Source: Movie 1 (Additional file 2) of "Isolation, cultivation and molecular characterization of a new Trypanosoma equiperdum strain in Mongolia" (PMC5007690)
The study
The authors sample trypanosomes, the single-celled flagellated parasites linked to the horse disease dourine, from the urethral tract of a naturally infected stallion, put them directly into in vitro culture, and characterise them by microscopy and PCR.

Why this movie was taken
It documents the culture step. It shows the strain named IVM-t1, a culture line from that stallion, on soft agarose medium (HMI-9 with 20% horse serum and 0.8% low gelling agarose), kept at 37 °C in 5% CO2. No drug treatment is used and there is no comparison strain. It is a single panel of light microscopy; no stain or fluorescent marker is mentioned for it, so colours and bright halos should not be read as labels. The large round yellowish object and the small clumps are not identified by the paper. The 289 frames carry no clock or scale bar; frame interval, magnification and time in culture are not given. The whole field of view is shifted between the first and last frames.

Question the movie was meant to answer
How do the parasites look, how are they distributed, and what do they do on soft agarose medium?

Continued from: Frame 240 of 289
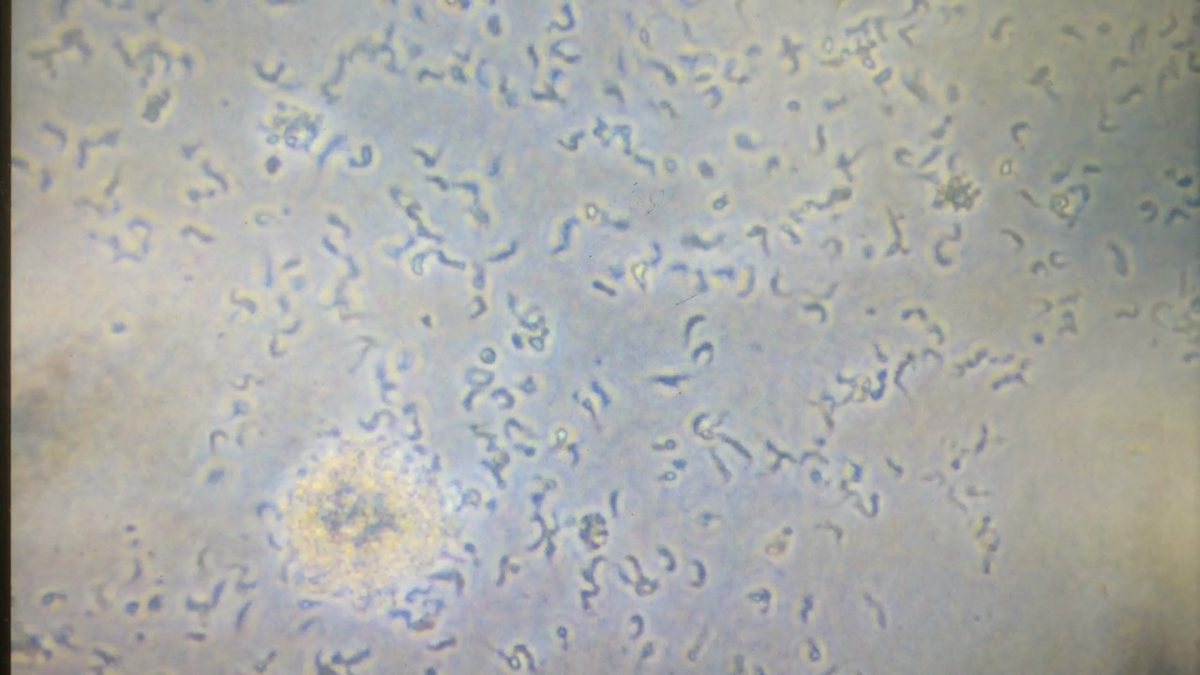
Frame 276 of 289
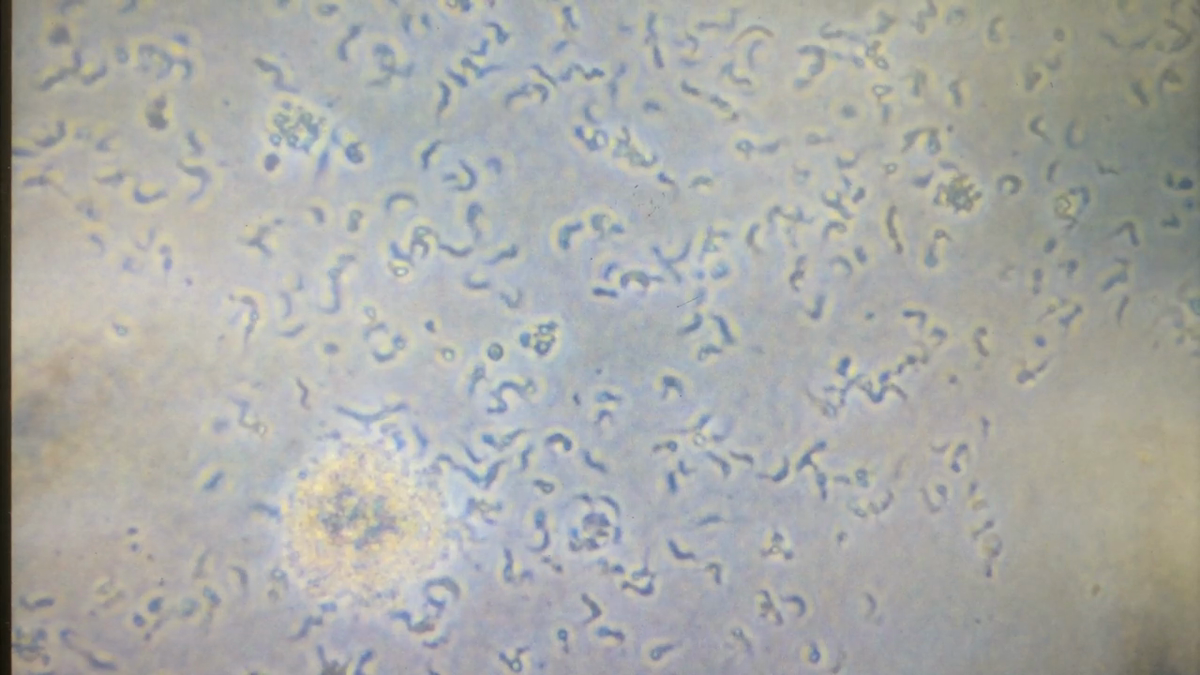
Active parasites gather around the mottled round body and curl along its edge. It begins almost clear of neighbours; one curved cell then lies against its flank, an angular arch next spans its top, and by the end curved cells enclose most of it. Flexible swimmers probably press against its surface as they beat, and may stick weakly. A passing encounter is still possible, and nothing shows them entering it. Its identity remains unknown: it could be a rounded cell or a tight clump, with some arcs loosening from the clump itself.

Beside the granular body, the hooked cell that had drawn into a compact oval stays compact for about the first quarter of the interval, then opens into a short rod and keeps changing its outline in the same place. Its rounding was therefore reversible, which again argues against death. By contrast, the isolated cell in the sparse area stays small and compact throughout, although its profile alternates between a ring and a dark oval, so it is probably turning or flexing out of view.

The central cluster reshuffles its small profiles without dispersing, so at least some of its members are probably alive. Its rounded neighbour still does not bend.

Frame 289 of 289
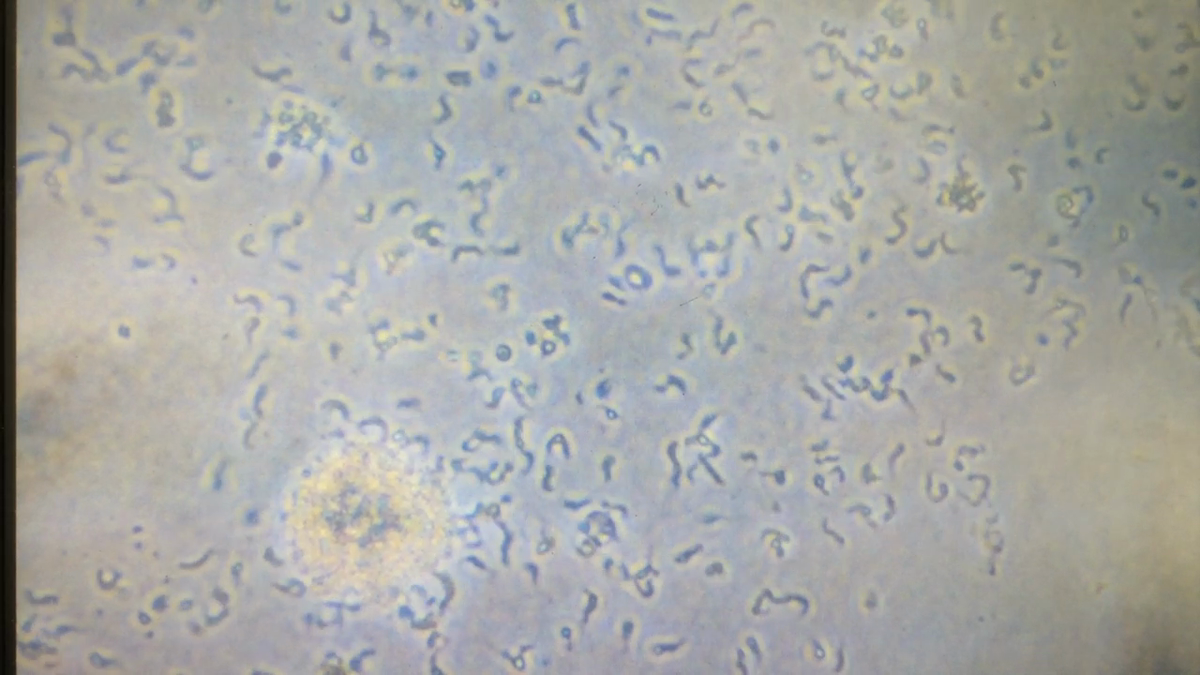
The parasites end the movie as they began, beating strongly and spread over the gel with no common heading. On the sparse side, a compact cell opens, meets a neighbour end to end in a long wavy outline, and the two finish as a separate hook and S-shape, probably freed from weak contact by their own beating.

At the edge of the granular body, a tight knot uncoils into a wavy form that lines up with a rod beyond it. These are probably two neighbours in a brief chain; nothing shows one cell dividing. Just above, a tapered rod curls into a near-ring and reopens as a hook without leaving its place. The linked bodies that began as the long, slender form still radiate from a small bright ring, flexing but not parting.

The mottled body looks less fully enclosed, favouring passing contact over firm sticking. The rosette and its dark companion persist. The isolated cell in the sparse area is still compact; because it bent vigorously earlier, it may be coiled, standing end-on or failing, and its shape cannot decide. Overall, the culture contains mostly active cells that reshape far more than they travel; whether the gel or frequent beat reversals limits progress remains unresolved.

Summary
The system is a dense culture of *Trypanosoma equiperdum* whose cells bend and tumble vigorously but travel little over soft agarose. In trypanosomes generally, dynein drives an attached flagellum that bends the whole body, while a microtubule corset keeps it slender yet flexible. No clock is given, so times are frame numbers. The curved bodies of frame 1 were proved motile by frame 37, when cells rearranged in different directions around fixed landmarks. By frame 101 a cell near the central cluster had knotted and reopened in place. Between frames 115 and 179, isolated cells flexed with little progress, a knot beside the granular body formed and loosened, and a long, two-part form folded about its joint without separating. Between frames 179 and 188 one cell advanced nearly a body length, and by frame 224 it had met a neighbouring pair in a tangle that soon loosened, while a non-bending rounded body was displaced among active cells. Two neighbours separated by frame 240. At frame 289 the population was still active and spread out, with the rosette intact. No division was confirmed.

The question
The movie answers this partly. Appearance is clear at the level of whole cells: slender, flexible bodies form commas, hooks, S-shapes and rods (frames 1, 101, 289), some with a fine tapering tail, but attached flagella and internal structure are unresolved. Distribution is clear within this field: cells are dense but uneven, mostly separate, with some small groups and lasting clumps, no common heading and no convincing gathering around the granular body (frames 1, 179, 289). They also show no collective migration of the kind insect-stage *T. brucei* shows on agarose (PMC2813273). Behaviour is clear for bending, tumbling and brief contacts (frames 101–240). Speed, growth and division are not answered, because scale, frame interval and culture age are missing. Without a liquid culture, agarose effects cannot be separated from the strain's normal swimming.

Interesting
First, cells beat strongly yet rarely advance. Of the bodies that could be followed for 36 frames, half moved less than about a quarter of a body length and about one in twenty moved roughly a body length or more; fast movers are the easiest to lose, so this is a low estimate. The gel may hold cells intermittently, or their beat may often reverse, which makes *T. brucei* tumble (PMC3499580). I am confident of the poor progress, unsure of the cause. High-speed imaging and tracking in liquid and at several agarose concentrations would separate these.

Second, compact ovals and knots can reopen into slender cells (frames 101, 165, 252), whereas a few round bodies never bend. One isolated cell did both: it was compact around frames 145–157, reopened by 165, then stayed compact from about 198 to the end. Compact shape alone is therefore a poor sign of death. I am fairly confident for the cells that reopened, though crowding can confuse identities. Viability dye with long single-cell tracking would test it.

Third, most contacts loosen, but two groupings last. The rosette persists throughout the movie, and the long two-part form, straight by about frame 22, stays linked at one point to frame 289 while its parts beat. The latter resembles daughters joined near their posterior ends before parting (PMC4159584), but adhesion fits both, and the rosette could also include dead material; I am unsure which. DNA and flagellar staining, viability dye and gentle dispersal would help, with antibody-depleted serum testing for agglutination.

